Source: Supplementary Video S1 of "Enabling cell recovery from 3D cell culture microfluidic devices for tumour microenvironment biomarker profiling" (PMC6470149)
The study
The authors work on an enzymatic way to retrieve cells grown in 3D collagen hydrogels inside microfluidic devices, so that they can be analysed by methods such as qPCR and image cytometry.

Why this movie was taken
It is part of characterising how the enzyme acts on the gel over time. A small droplet (5 µl) of rat tail type I collagen hydrogel, 1.2 mg/ml, was set in a glass-bottom dish, left overnight, and treated with collagenase P in PBS (2 mg/ml according to the supplement) at room temperature. No cells are mentioned in this preparation. Imaging is label-free confocal reflection microscopy: 488 nm laser light reflected by the collagen fibres is detected and displayed in blue, paler where the signal is stronger. Reflected light is not specific to collagen. Single panel; 150 frames; the printed clock, apparently min:s, runs from 00:00 to 07:27, about 3 s per frame. Scale bar 50 µm; the field is roughly 210 µm wide.

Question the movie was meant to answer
How does the collagen fibre network respond over time to collagenase, and how quickly?

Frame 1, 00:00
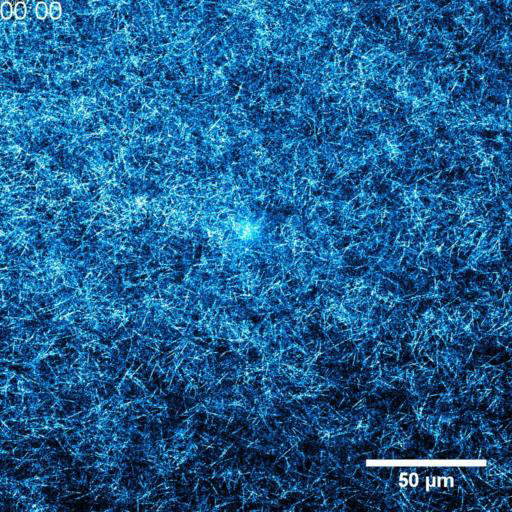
This is a cell-free matrix: type I collagen triple helices that have self-assembled, side by side and staggered, into fibrils which entangle into a water-filled gel. Contacts between fibrils and continuity along them carry the load, so cutting enough strands should turn the solid into loose fragments and soluble peptides. Collagenase P is a bacterial (*Clostridium*) preparation. From other work, its zinc-dependent collagenases cut native triple helices at many sites, whereas mammalian collagenases make essentially one cut per helix. The enzyme must diffuse through the pores, bind fibril surfaces and erode them, and the movie tests how fast this dismantles the network at room temperature.

At clock zero the network still looks intact: thin, straight fibre segments, several micrometres long, cross at many angles across the whole field, without obvious alignment, cleared holes or a digestion front. The mesh is sparser toward the lower edge, probably because of uneven gelation or a tilted optical section, although early erosion cannot be excluded from one frame. Dark gaps are not necessarily empty, since reflection misses steeply inclined fibres, and the bright central spot may be an optical reflection rather than dense collagen. Whether enzyme has already reached these fibres is not shown.

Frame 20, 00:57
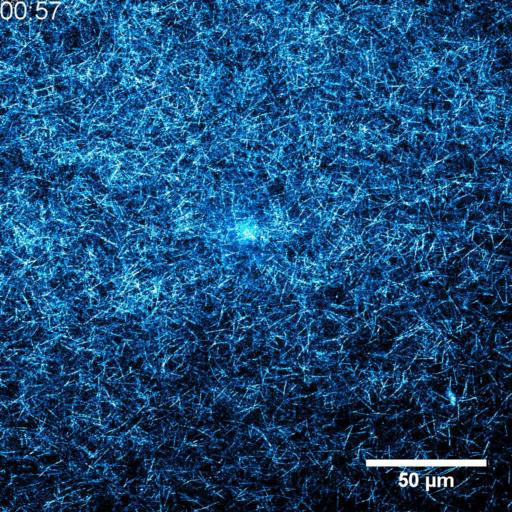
The collagen network is still continuous but is becoming looser and is on the move. In the first 10 s or so the fibres in the section are almost completely exchanged although density does not fall, so the gel is passing through the optical plane, probably because it or the focus is settling. The motion then slows. By about 00:30 most fibres can be followed for 10 s or more with hardly any sideways shift, so the slower exchange that continues is mainly vertical, while the fixed central spot is probably optical.

Only after about 00:20 does the mesh clearly thin. By this point the lower right has lost about 30% of its displayed brightness and the upper left about 15%, and fibres at lower right stand apart across wider dark gaps. Probably collagenase is cutting load-bearing strands, letting the gel relax, swell or settle before much collagen has dissolved. Surviving segments are still straight and several micrometres long, which fits loss of some strands better than uniform shortening. Enzyme acting from one side, or a sparser gel edge drifting into focus, could each explain the uneven thinning. The compact bright cluster newly visible at lower right may be gathered fibres or debris carried into the plane.

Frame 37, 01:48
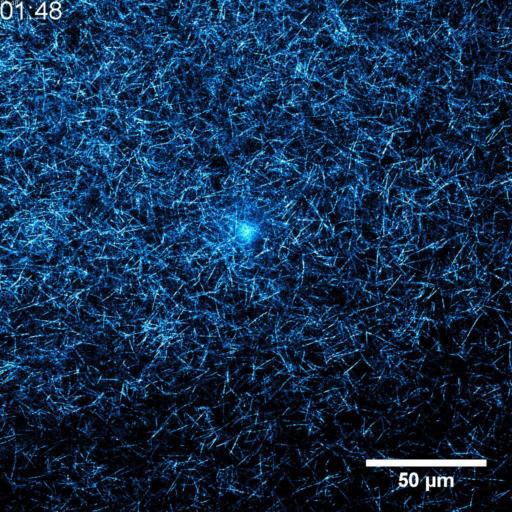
The collagen network is losing density across the whole field, and faster than in the first minute. Displayed brightness overall has fallen to about half of its start, and the sparse zone has spread from the lower right across the right side and the bottom, leaving the upper left densest. There is no sudden collapse. The faint haze between fibres fades along with many of the strands, while the strongest remaining strands stay nearly as bright as at 00:57. That would fit thin fibrils, with the most surface per mass, being eroded below detection first, although less scatter from collagen above and below the section would also remove haze.

Movement still contributes. The compact cluster at lower right brightened until about 01:15 and was gone by about 01:33 with little sideways shift, so it probably passed vertically through the section rather than being digested. A fibre tuft left of centre stays nearly in place for the last 20 s or so, again suggesting mainly vertical motion. Probably collagenase is weakening the gel, which swells or settles as it dissolves. The spreading sparse zone could be a digestion front or the sloping edge of a moving gel.

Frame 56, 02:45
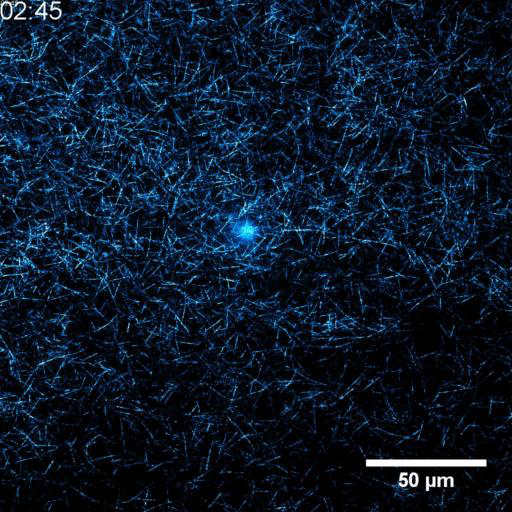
The collagen network is now thinning everywhere in the same proportion: each part of the field, including the still densest upper left, loses roughly half of its displayed signal over this interval. Loss is fastest until about 02:30 and then slows, with no abrupt collapse, opening wide dark gaps, most of all at lower right. The central reflection dims far less than the collagen, which argues against a large fall in laser power or detection. Equal proportional loss fits enzyme already working throughout the mesh better than a sharp digestion front, but a gel moving through the focal plane could still mimic part of it.

The weak background between fibres keeps fading, and outside the upper left even the strongest strands are now somewhat dimmer, so survivors may be thinning too. They remain straight and several micrometres long. Most fibres can still be followed over about 10 s with almost no sideways shift, but the arrangement changes within about 20–30 s, so the weakened gel is probably still moving vertically. A loose sheaf right of and below centre, present by 02:36, holds its position at 02:45; it may be gathered strands or new material entering the section.

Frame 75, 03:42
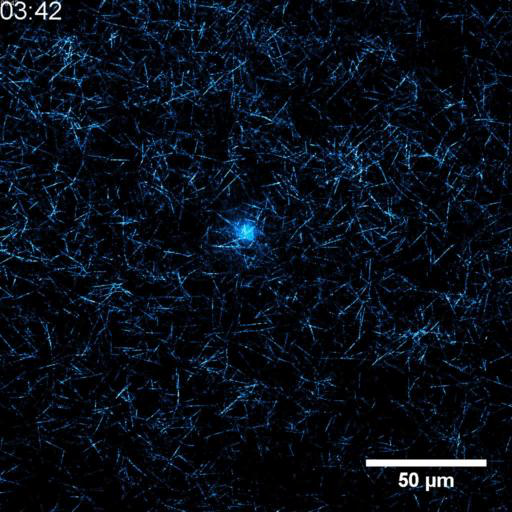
The collagen network is now losing strands fastest where it had been densest. The upper left loses about half of its displayed signal while the lower right loses only about a fifth and even shows new tufts. Density is therefore evening out, which weakens the earlier idea of a front sweeping in from the lower right. More likely, collagenase has permeated the open mesh and is cutting throughout it. An enzyme of about 100 kDa should need only minutes to diffuse across this distance, so the early unevenness could reflect its arrival, or simply the gel's starting density.

What remains is patchy, with small tufts separated by nearly fibre-free spaces, as expected if cutting breaks a connected mesh into loosely linked clumps, though links outside the section are invisible. The surviving pieces are still straight and several micrometres long. The sheaf seen at 02:45 has dispersed or left the plane. Fibres are also exchanged faster than a minute ago: about half of the pattern changes within 10 s and most of it within 20 s, and newly appearing strands account for much of the change. Digestion cannot add fibres, so fresh collagen is moving into the section as the gel loosens.

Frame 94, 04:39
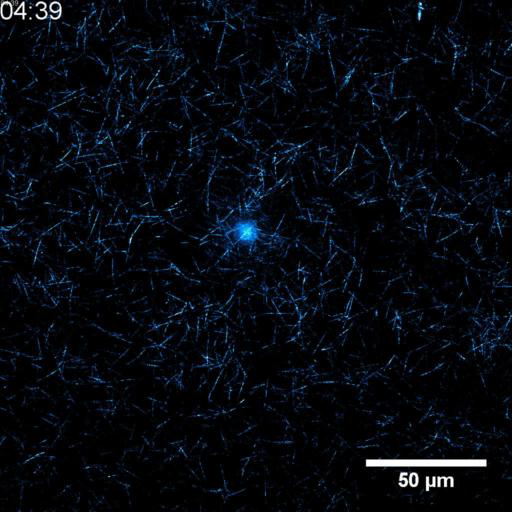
The collagen network is now approaching a sparse scaffold, with the dense upper left reduced to nearly the same openness as the rest. The decline is gradual, clearest between about 04:00 and 04:12, and leaves no advancing boundary, so collagenase is most likely cutting throughout the mesh. The surviving strands are also dimmer, the strongest by roughly a fifth across most of the field since 03:42 while the central reflection hardly changes, so survivors are probably thinning as well as becoming fewer. Within about 20 s most fibres in the section are still replaced by others, with little sideways movement, so no single cut can be followed.

Some survivors now appear as gently bent or kinked strands, notably right of centre and below centre, which qualifies the earlier description of uniformly straight pieces. They may be slack fibres released from tension as their neighbours are cut, or short pieces still joined end to end; thinning may also simply have exposed curves the mesh had hidden. Compact bright streaks near the top, one present since about 04:27, could be bundled remnants or debris entering the plane. Many pieces remain several micrometres long, without obvious general shortening.

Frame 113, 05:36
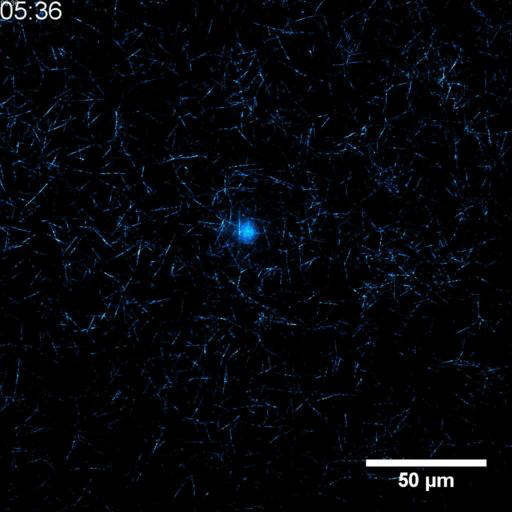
The collagen continues to lose substance within its surviving strands as well as losing strands. The strongest strands dim further, and relative to their own brightness somewhat fewer unbroken pieces exceed 5 µm than at 04:39, a change already present by about 05:10; short, faint dashes and specks are especially common right of centre. This is the first hint of general shortening. Thinner fibrils probably reflect less light, so collagenase eroding the surface could dim a fibre into a broken line before it is cut through. Fewer crossings between strands, or loosened pieces tilting out of the section, would also make pieces look shorter, so fragmentation is likely but not proven.

The loss stays gradual, with no collapse. The lower edge remains the emptiest region, so the evening-out noted at 03:42 was incomplete; starting density or drift may explain this better than a front. Loose, speckled tufts persist between open gaps, probably remnants of the mesh. The bright streak near the top kept its position while fading steadily from about 04:50 to 05:15, more consistent with slowly leaving the plane than with sudden digestion.

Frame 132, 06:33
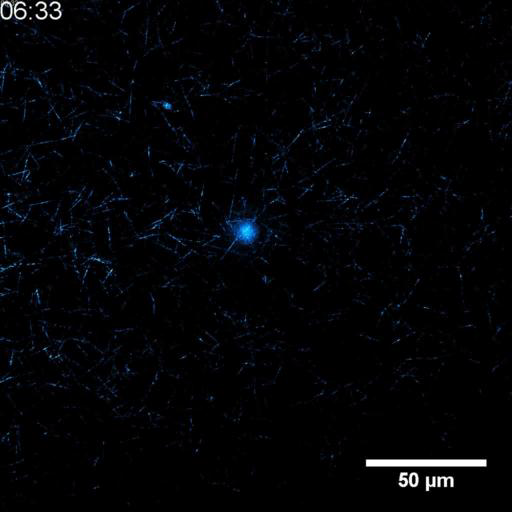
The collagen network is passing from a sparse scaffold to scattered remnants, and the loss is uneven again. After slower thinning until about 05:50, the lower right loses roughly half of its remaining signal every 30 s, about twice its earlier pace, while the upper left loses only about a fifth and keeps the brightest fibres; the right half and lower edge show mostly faint broken lines. The central reflection stays steady, so detection has not dimmed. Collagenase is probably still cutting throughout, with sparser or thinner-stranded regions falling below detection first; a tilted gel remnant sinking or lifting out of the section would give the same asymmetry. Either way, the evening-out noted at 03:42 was temporary.

The short specks seen at 05:36 have not accumulated, as expected if fragments dissolve or diffuse away. Yet some strands on the left still run roughly 20–30 µm, so erosion has not shortened everything. A compact body at upper left brightens in place from 06:15, probably a clump or debris moving vertically into focus rather than collagen reassembling.

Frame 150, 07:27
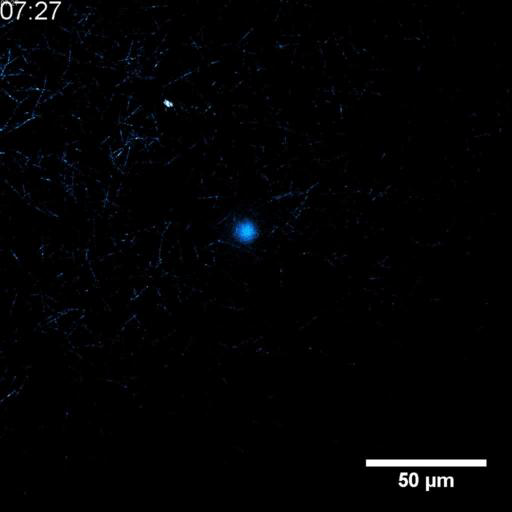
The collagen has lost most of its detectable network, leaving dim remnants mainly in the upper left and about 2% of the starting displayed brightness overall. Thinning continues through the interval and is clear by about 07:00; the right half and bottom are nearly fibre-free by 07:18. Density falls off gradually toward the lower right, so collagenase is probably still cutting throughout, with sparser regions vanishing first. A sloping remnant leaving the section remains an alternative, but the steady central reflection rules against dimmer detection.

The remnants no longer move alike. Strands still visible in the sparse centre, right and lower parts drift sideways together at roughly 0.1 µm/s, several times faster than those in the upper left, where one tuft holds its place from 07:09. Such uneven motion is not stage drift; probably the sparse side has lost its anchorage while denser remnants are still linked.

Many survivors are now beaded lines, consistent with uneven erosion, though a dim strand near the detection limit would look the same, and a few still span 15–20 µm. The compact body brightens without moving as fibres around it change, making debris likelier than a collagen clump.

In this section, then, the mesh is largely dismantled within about 7.5 minutes, gradually and incompletely; drift prevents a true digestion rate.

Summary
Type I collagen fibrils form a water-filled mesh held together by contacts and by continuity along strands. From other work, bacterial collagenases cut collagen at many sites, mammalian ones at a single site (PMC4931465). Here the mesh is dense at 00:00; during the first 10 s the gel moves quickly through the section without losing density, then slows. It is visibly looser by 00:57. By 01:48 displayed brightness has roughly halved, the haze between fibres has faded and one side is sparse, yet the strongest strands are nearly as bright as before. Between 01:48 and 02:45 every part of the field loses about half of its signal, and at 03:42 patchy tufts stand between open gaps. From about 02:45 the surviving strands themselves dim, first outside the densest region. Around 04:39 the network is a sparse scaffold with some bent strands; faint dashes and specks become common by 05:36. By 07:27 only dim, often beaded remnants persist, mainly where the gel began dense. Collagenase probably permeated the mesh early and cut throughout it, so connections failed and thin fibrils vanished before thicker ones. New fibres kept entering the optical section, so some losses and gains reflect movement.

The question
The movie answers the question partly. The network responds by gradual loss of density, without abrupt collapse or a convincing digestion front within this 210 µm field. Displayed brightness in the section is flat for about 20 s, falls to half by about 01:50, a quarter by about 03:05, a tenth by about 04:40 and about 2% at 07:27. The central reflection dims far less than the collagen and is steady late on, which argues against simple loss of detection. A front may still exist at larger scale: in the paper's companion movie, with 8 mg/ml enzyme, cells in a gel start to shift on one side within the first minutes and only after about 10 minutes on the other.

A true digestion rate cannot be read. Fibres can usually be matched over about 10 s but are largely exchanged over 20–30 s or more, mostly without sideways shift, so the section moves vertically relative to the gel. Displayed brightness is not proportional to collagen mass, the time of enzyme addition is not shown, and there is no untreated control here.

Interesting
1. Many strands and the haze vanish before the strongest survivors dim; modest apparent shortening and beading come later. Thin fibrils may dissolve first, with thick ones eroding unevenly at weak or enzyme-rich sites. Moderately sure of the sequence, unsure of the cause, since dim or tilted fibres also look broken. Timed fixation and electron microscopy could measure diameters and pits.

2. Bent or kinked strands become noticeable around 04:39, although a curved one is already present at 01:48. Cutting may release tension stored during gelation, or thinning may expose existing curves. Low confidence. Tension matters because in lung strips moderate stretch protected against bacterial collagenase while larger or cyclic stretch sped digestion (PMC4940411). Tracking beads during digestion, or comparing gels set anchored and floating, would test this.

3. The mesh shifts while still continuous, and near the end strands on the sparse side drift sideways at about 0.1 µm/s while those where the gel began dense barely move. Cutting may mechanically loosen the gel before dissolving it, with starting density setting local survival. Confident of the uneven movement, but a sinking or tilted gel could explain the pattern of loss. Z-stacks with embedded beads, enzyme-free and inactivated-enzyme controls, and rheology would separate these possibilities.

